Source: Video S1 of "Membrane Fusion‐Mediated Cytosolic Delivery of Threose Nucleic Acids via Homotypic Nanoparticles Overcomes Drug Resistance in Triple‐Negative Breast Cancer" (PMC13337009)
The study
The authors make nanoparticles with a core of poly-L-lysine and an antisense threose nucleic acid against AKT2, coat them with membrane taken from MDA-MB-468 cells (a human triple-negative breast cancer line), and test how they enter cells of the same line.

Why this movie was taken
It is the untreated condition of a live lipid-mixing assay; companion movies use cells depleted of cholesterol. The nanoparticle membrane shell carries DiO (donor) and the plasma membrane of the live MDA-MB-468 cells carries DiI (acceptor). The signal is DiI emission on 488 nm excitation (FRET), expected only where the two dyes are within about 10 nm. One panel, one channel, shown in yellow; this appears to be the FRET channel, though the colour is not explained. Confocal, 63x objective, recorded for 5 min starting 55 min after nanoparticles were added. Frame interval not stated. Scale bar 8 µm.

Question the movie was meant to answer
Does a FRET signal between nanoparticle shell and cell membrane appear during the recording, and if so where and how does it change?

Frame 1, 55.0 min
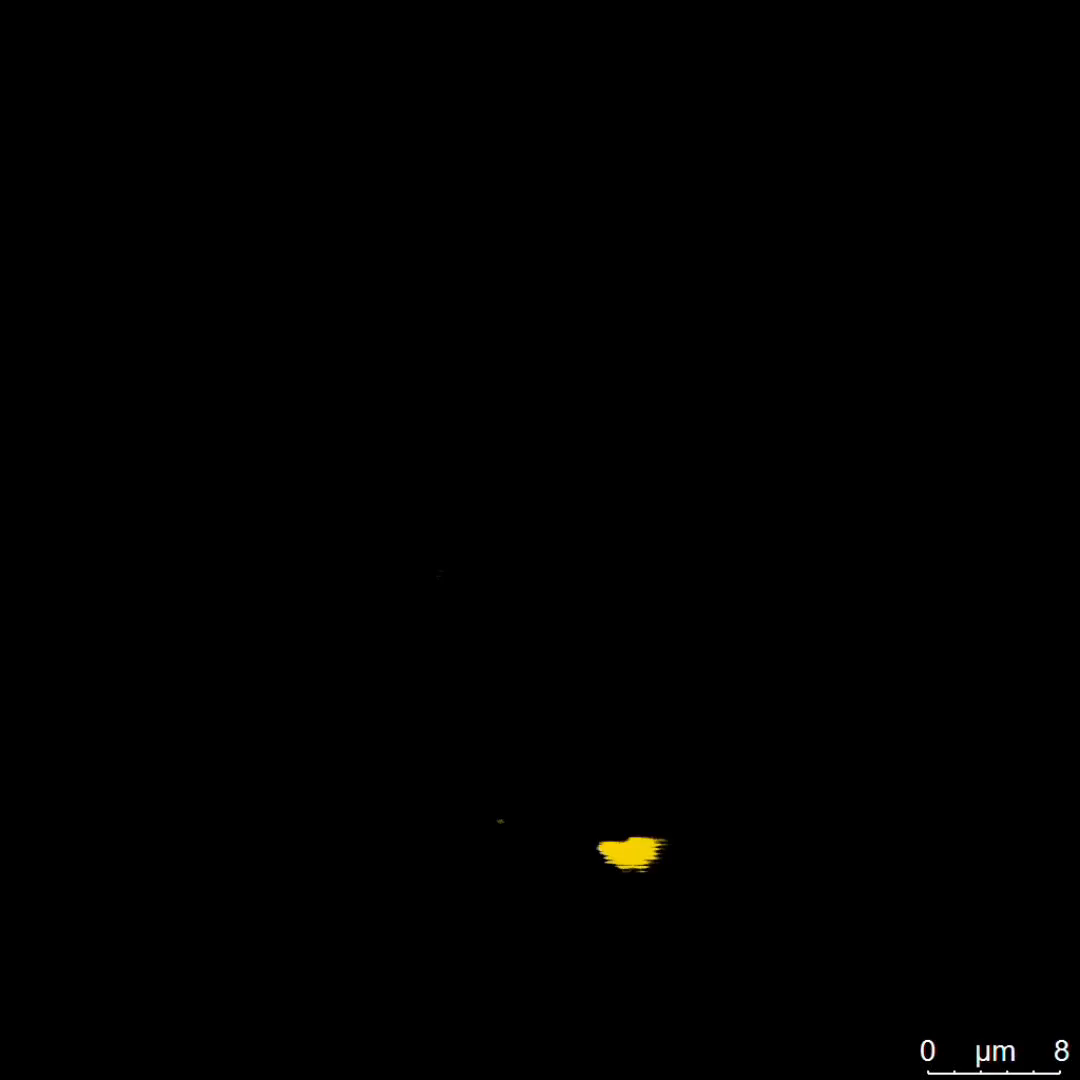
MDA-MB-468 cells are meeting nanoparticles wrapped in membrane from their own line: a poly-L-lysine core carries the antisense strand against AKT2, and a DiO-labelled lipid shell faces the cell's DiI-labelled plasma membrane. Such a particle could enter by endocytosis, shell intact, or its shell could fuse with the plasma membrane and release the core directly into the cytosol. In fusion, the two bilayers merge and DiO and DiI diffuse together within about 10 nm, so 488 nm excitation yields DiI emission. Membrane cholesterol often promotes the merging of bilayers in other systems, hence the depleted companion movies.

At 55 min DiO and DiI probably already share membrane at one site: a single saturated patch about 4 µm wide and 2 µm high gives FRET signal, plus a tiny faint spot about 6 µm away, while the rest of the field is dark. That patch is far larger than a typical nanoparticle of 100–200 nm, so it probably reflects a cluster of particles, or shell lipid in a membrane bleb or fragment. Without a cell outline, surface fusion cannot be separated from mixing inside an endosome. Very tight docking could also contribute. Direct DiI excitation is a weaker explanation, because DiI-bright membranes in the cholesterol-depleted companion give almost no signal in this channel, provided the settings match.

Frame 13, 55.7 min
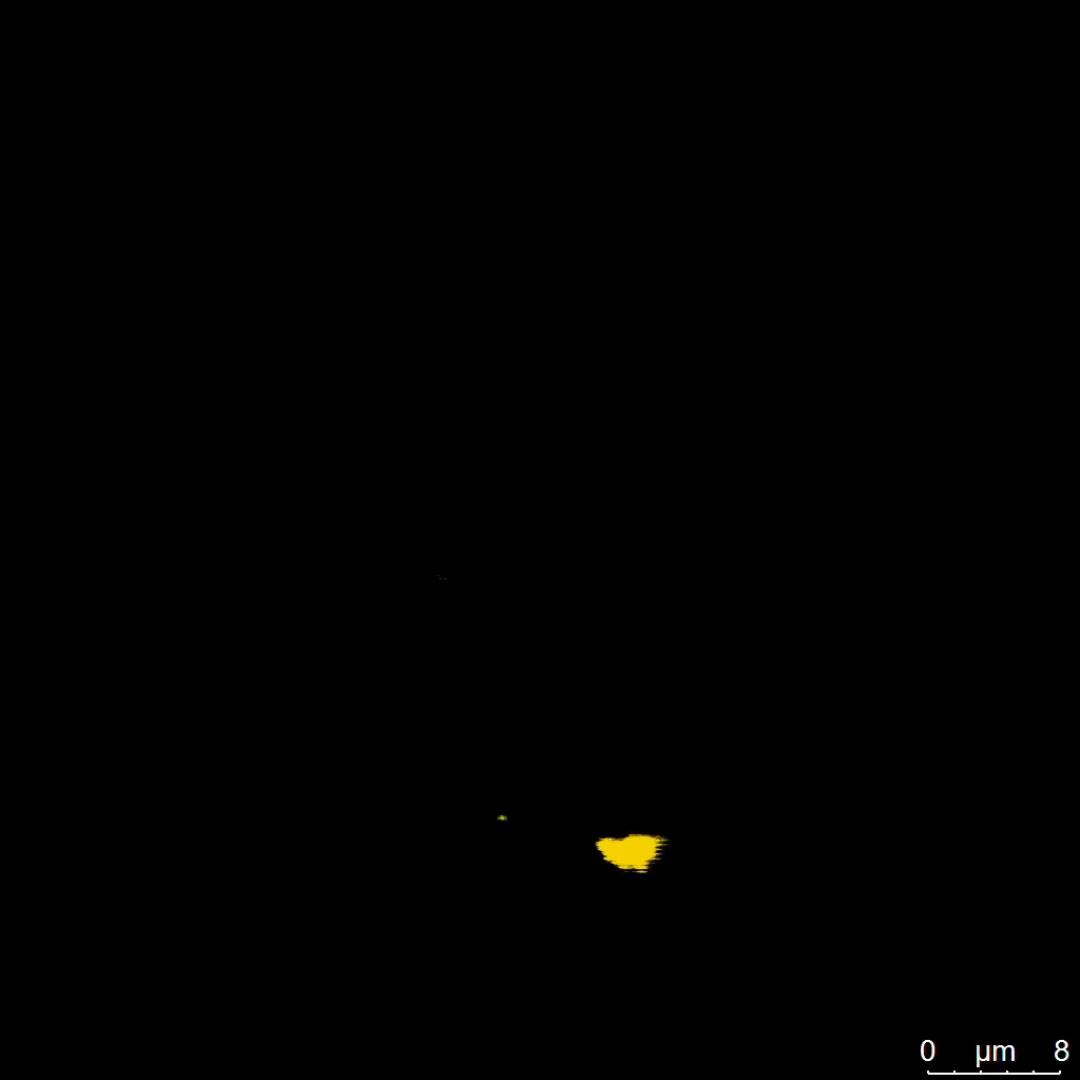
DiO and DiI are probably coming into closer contact at the small satellite site, where the faint spot brightens about threefold in steps over about 40 s while shifting only about 0.2–0.3 µm. The steady rise suggests ongoing lipid exchange between a particle, or a few, and cell membrane, though tightening contact or a slight focus shift could do the same.

The main patch keeps its place and general shape, but its area grows by about 14%, mostly within the first 25 s and mainly across its short axis. A little more mixed membrane, or a small focus shift, would explain that. DiI-type dyes in a continuous plasma membrane typically diffuse at about 1 µm²/s, enough to cross several micrometres in this time. The sharp boundary therefore suggests that the mixed lipid is confined in a particle cluster, a bleb or endosomes, or that dye escaping into the surrounding membrane becomes too dilute for FRET while fresh mixing replaces it.

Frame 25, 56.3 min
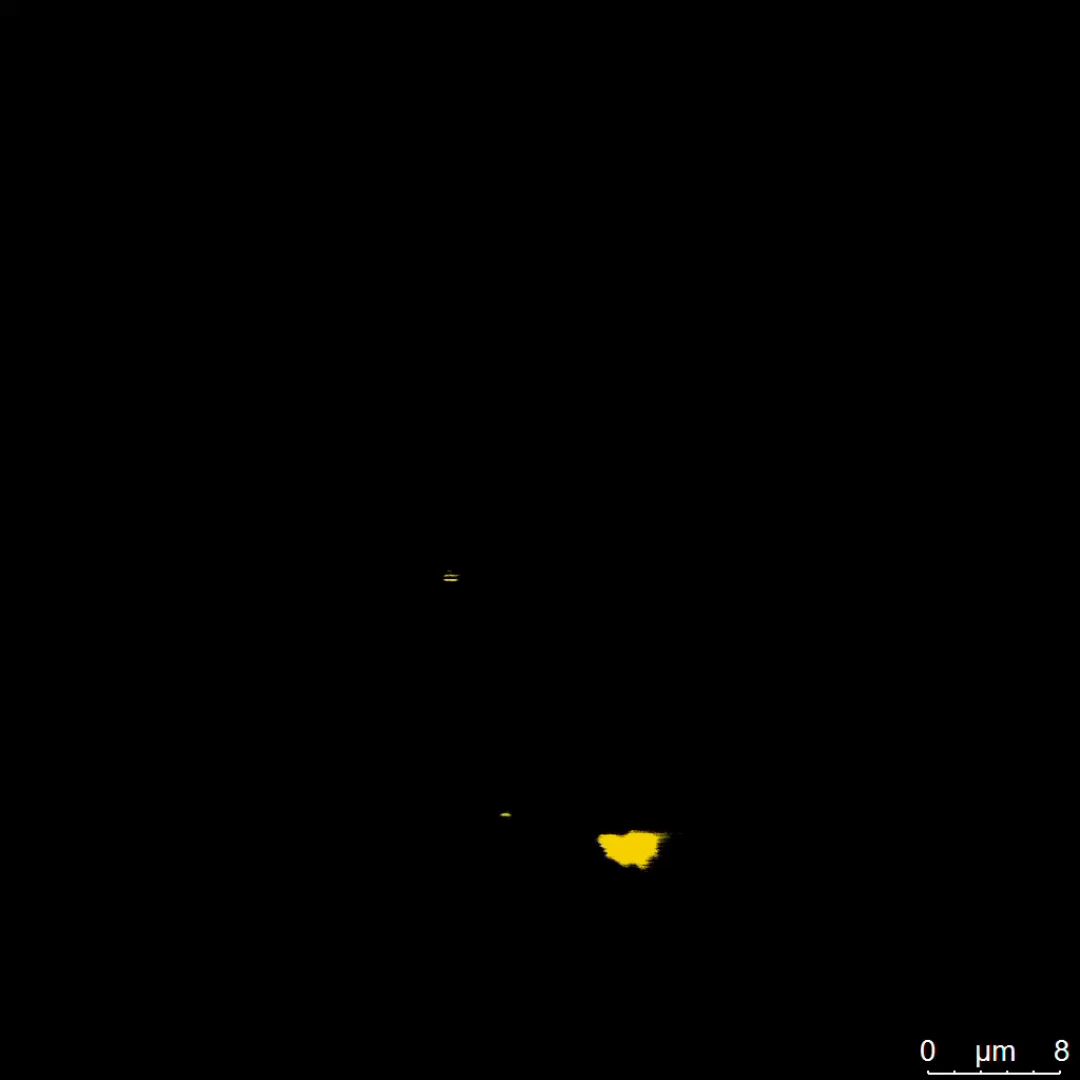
A second small site where DiO and DiI come close together has appeared nearly 20 µm from the main patch. It is barely detectable at 55.7 min, clear about 12 s later and strongest near 56.1 min, when it is roughly 1 µm wide, then it loses nearly half its signal by 56.3 min. Its distance and abrupt onset suggest separate particles mixing lipid with cell membrane, rather than dye spreading from the patch. An already mixed structure could instead be moving through the focal plane, which the rapid rise and fall and a shift of about 0.3 µm would also fit.

If this is mixing, it need not mean delivery: in hemifusion only the outer leaflets merge, so FRET can rise while the antisense core stays enclosed.

The first satellite stays compact and its signal persists. It and the main patch shift together by about 0.2 µm, so the satellite's earlier movement may also have been cell or stage drift. The patch shows no clear net growth in this interval, consistent with its mixed lipid remaining confined.

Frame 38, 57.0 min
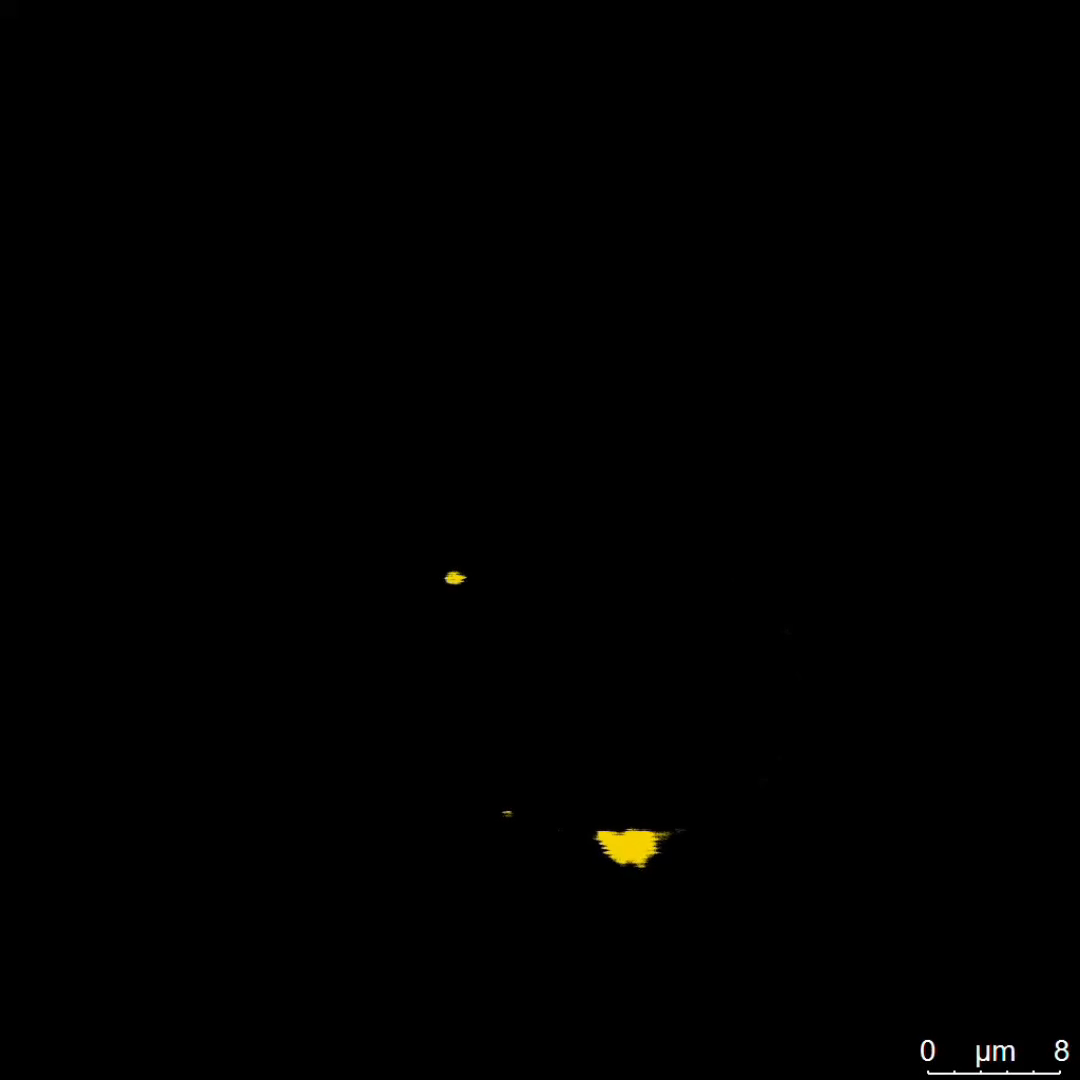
DiO and DiI come into much closer contact at the distant site, now the most active in the field. Its FRET signal fades further to 56.5 min, then climbs about tenfold over 30 s into a solid spot roughly 1.4 µm by 0.8 µm, so the weakening I noted earlier was not the start of lasting dye dilution. Several clustered particles mixing in turn, lipid passing slowly through a narrow hemifusion connection, or a cluster moving into focus would all look like this. The speed alone does not choose between them: single influenza particles mixing lipid with endosomes usually needed up to a few minutes to release their dye, and only sometimes seconds (PMC3974867).

The first satellite flickers and ends slightly weaker as the distant site strengthens, which argues against a uniform focus change or brighter excitation, but not local membrane tilt. The main patch keeps its outline apart from a faint fringe along one edge, possibly a little mixed lipid escaping, so most remains confined. A few barely detectable specks elsewhere are too weak to count as new mixing sites.

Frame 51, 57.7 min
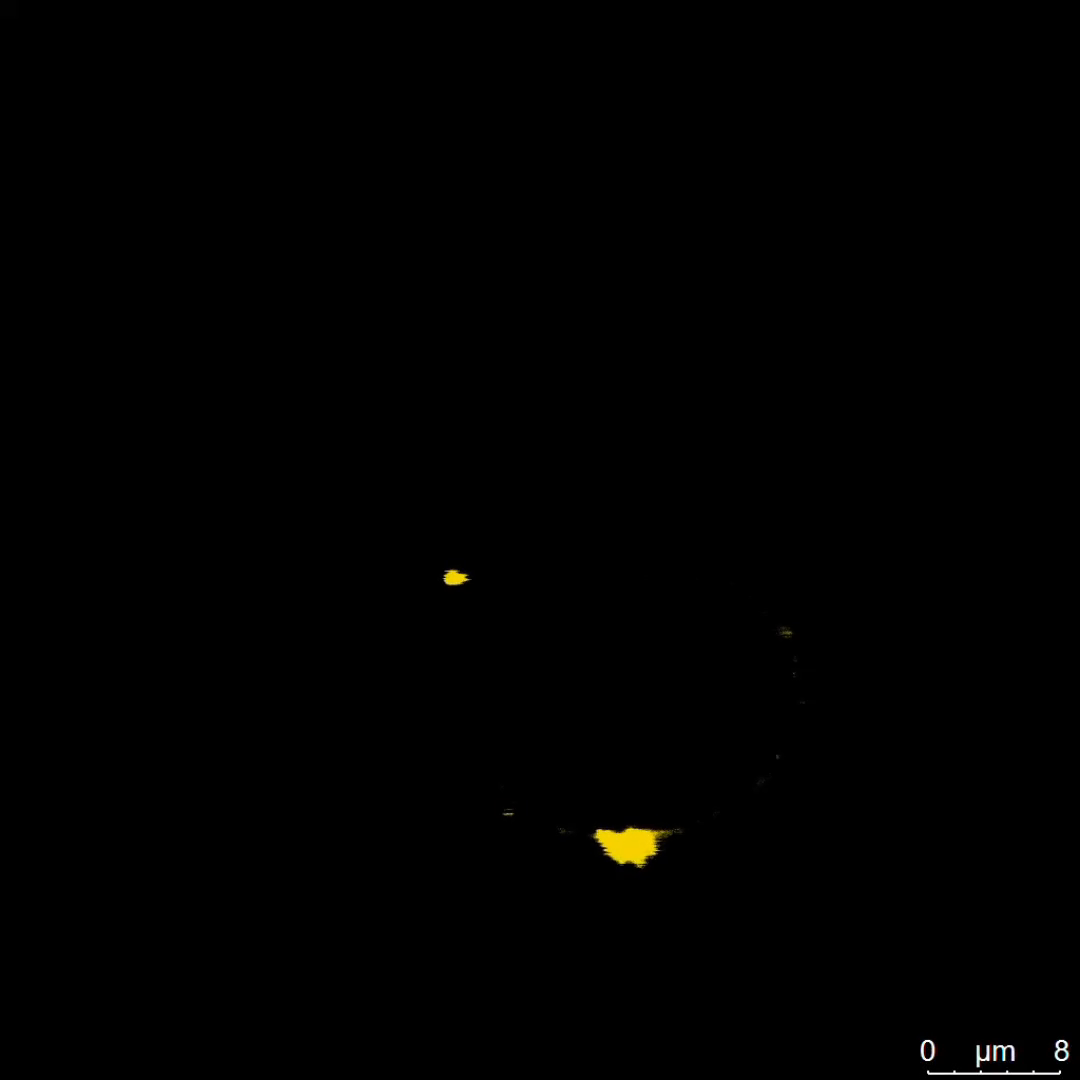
A rounded cell is now gaining FRET signal at many points along its surface. Faint specks strengthen over about 40 s and fall on one smooth arc, consistent with the edge of a cell roughly 20 µm across. The arc passes through the first satellite and along the patch's inner edge. I dismissed some of these specks earlier as too weak, but they recur in place and intensify.

The strongest speck, about 15 µm from the patch, brightens early, before much of the membrane between them, so dye is probably not spreading as a front from the patch. Separate particles mixing lipid around the surface fit better, although general dye build-up, direct DiI excitation or a focus change could also lift a dim membrane into view.

If the cell lies within the arc, the patch bulges outward, favouring a surface-bound particle cluster over an endosome. Its stable outline suggests most mixed lipid remains there. The distant site stays strong.

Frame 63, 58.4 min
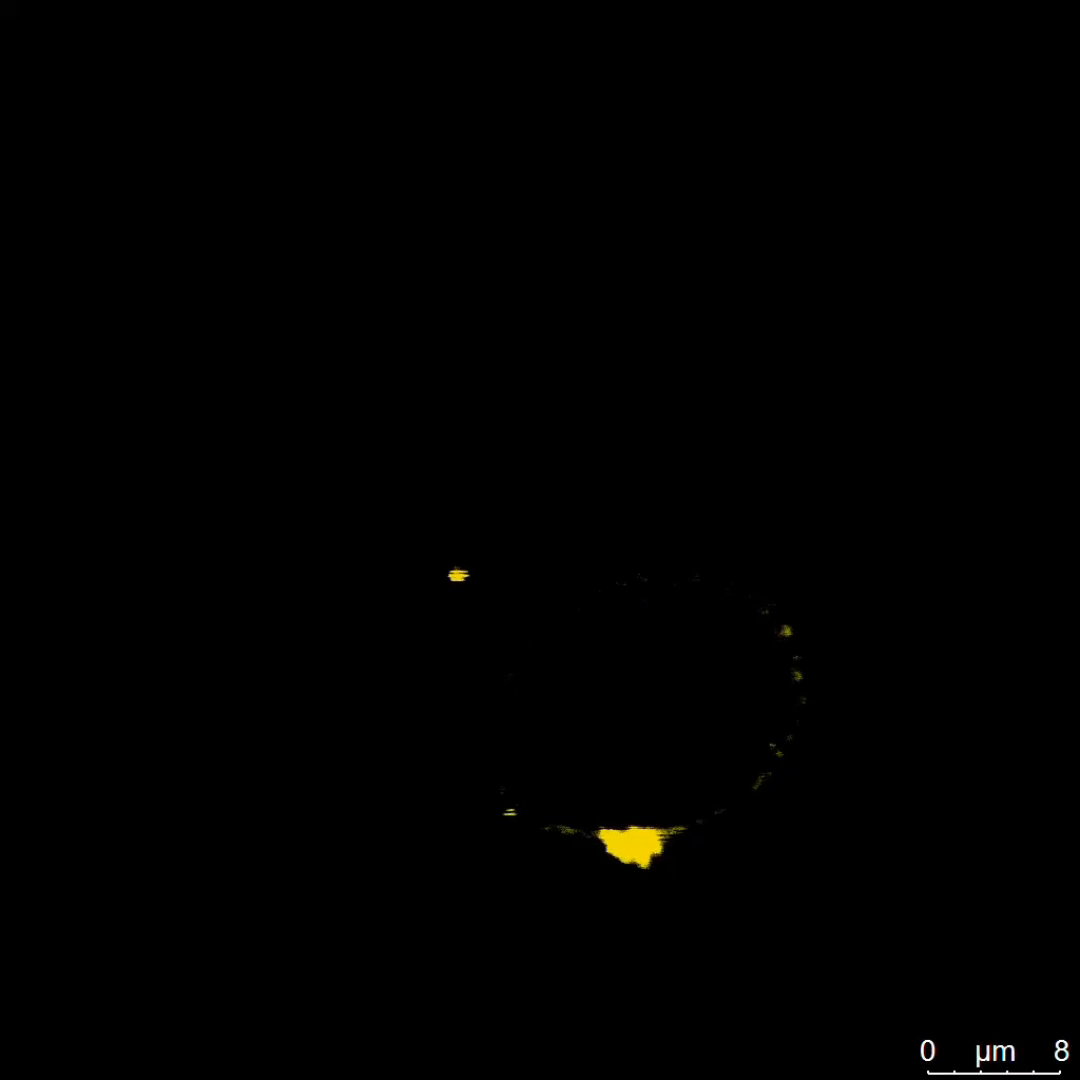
This MDA-MB-468 cell now gives FRET signal around much of its surface: weak signal reaches the side opposite the patch, tracing a broken outline about 18 by 16 µm, while membrane facing the distant site stays almost silent. The sites on one flank strengthen in place over about 40 s, and a few new ones appear between them. The companion two-dye recording of this cell, which starts near 58.2 min, shows about three-quarters of the outline already labelled with DiI, but hardly any DiO along it. Many particles mixing lipid locally could produce this, since DiO dims when it hands its energy to DiI. Direct excitation of the DiI-rich membrane, or membrane moving into focus, could add to it.

The patch lies on the outer face of this outline and is dense in DiI, so it is a surface-bound cluster or bleb rather than an endosome. Weak FRET along the membrane on both sides becomes clearer, extending about 2 µm or more, probably from lipid leaking out of the patch or from neighbouring particles. The cell interior shows no clear FRET in this plane, but intact internalised shells could be silent.

The distant site lies about 5 µm outside the outline. It is a DiI-bright body at the edge of a larger neighbouring cell with little DiI, so its lipid is not mixing with this cell; it shrinks slightly.

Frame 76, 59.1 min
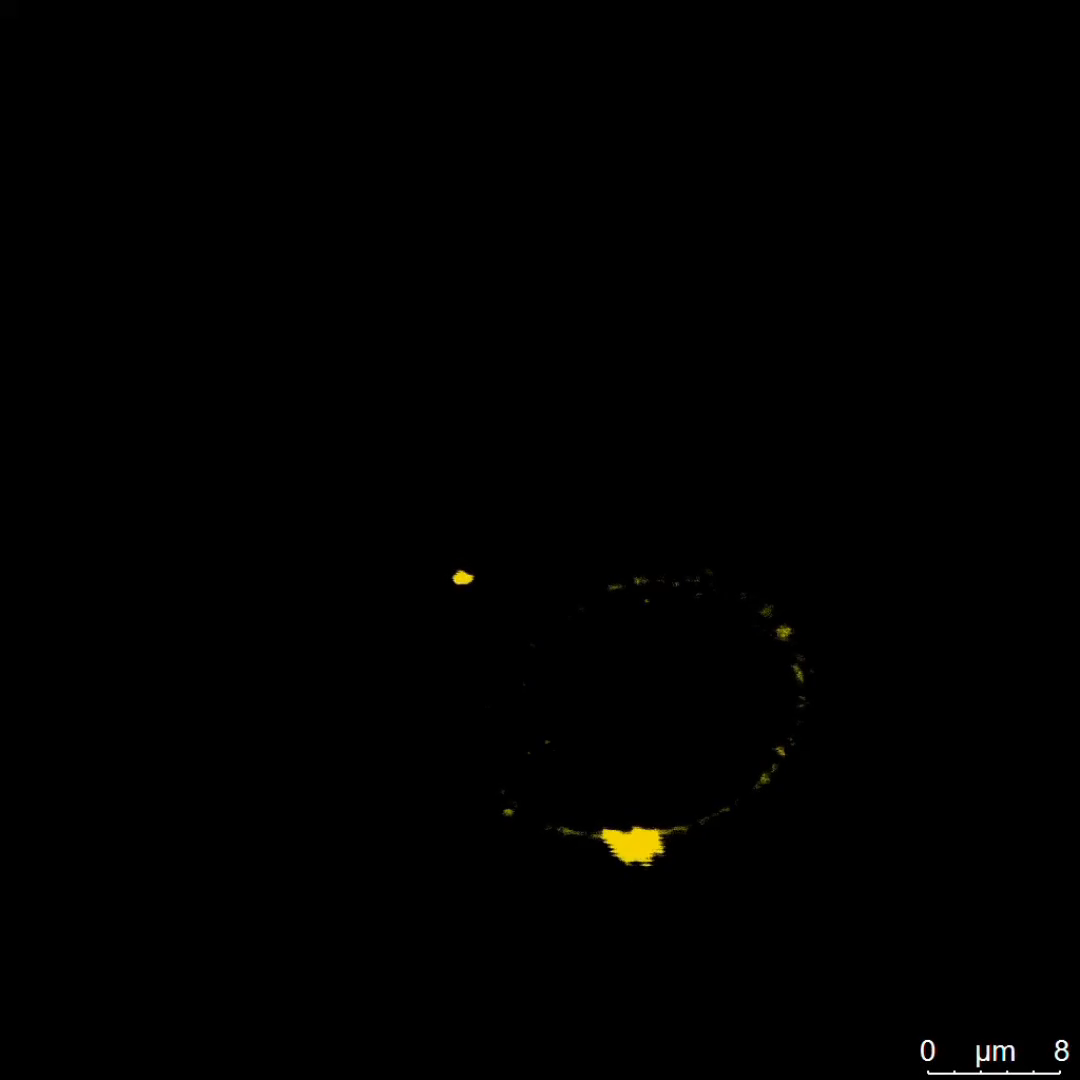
The MDA-MB-468 cell's plasma membrane is gaining DiO-DiI contact both at established sites and in the gaps between them, so the total FRET along the outline about doubles. Beside the patch, isolated specks join over about 40 s into a thin, nearly continuous line reaching about 4 µm along the cell edge. Sites on that flank strengthen in place, and the membrane opposite the patch gains a broken row of signal, while the side facing the distant site stays sparse. The companion recording shows DiO starting to emerge on this outline now. DiI there rises too, by roughly 45%, so incoming shell lipid probably adds to a modest shift of the membrane into focus. Mixed lipid may be spreading laterally from many local sources until they overlap, with particle-by-particle supply setting the slow pace.

The patch's outer tip shortens slightly, but most of its lipid stays confined. The first satellite dims and only partly recovers. A few faint specks lie 1–2 µm inside the outline. The companion finds DiI in such specks on the side facing the neighbour, as expected of early endosomes or membrane folds, but they are too weak to show uptake. The distant site stays strong and shifts about 0.3 µm, more than the patch, as expected of a site attached to another cell.

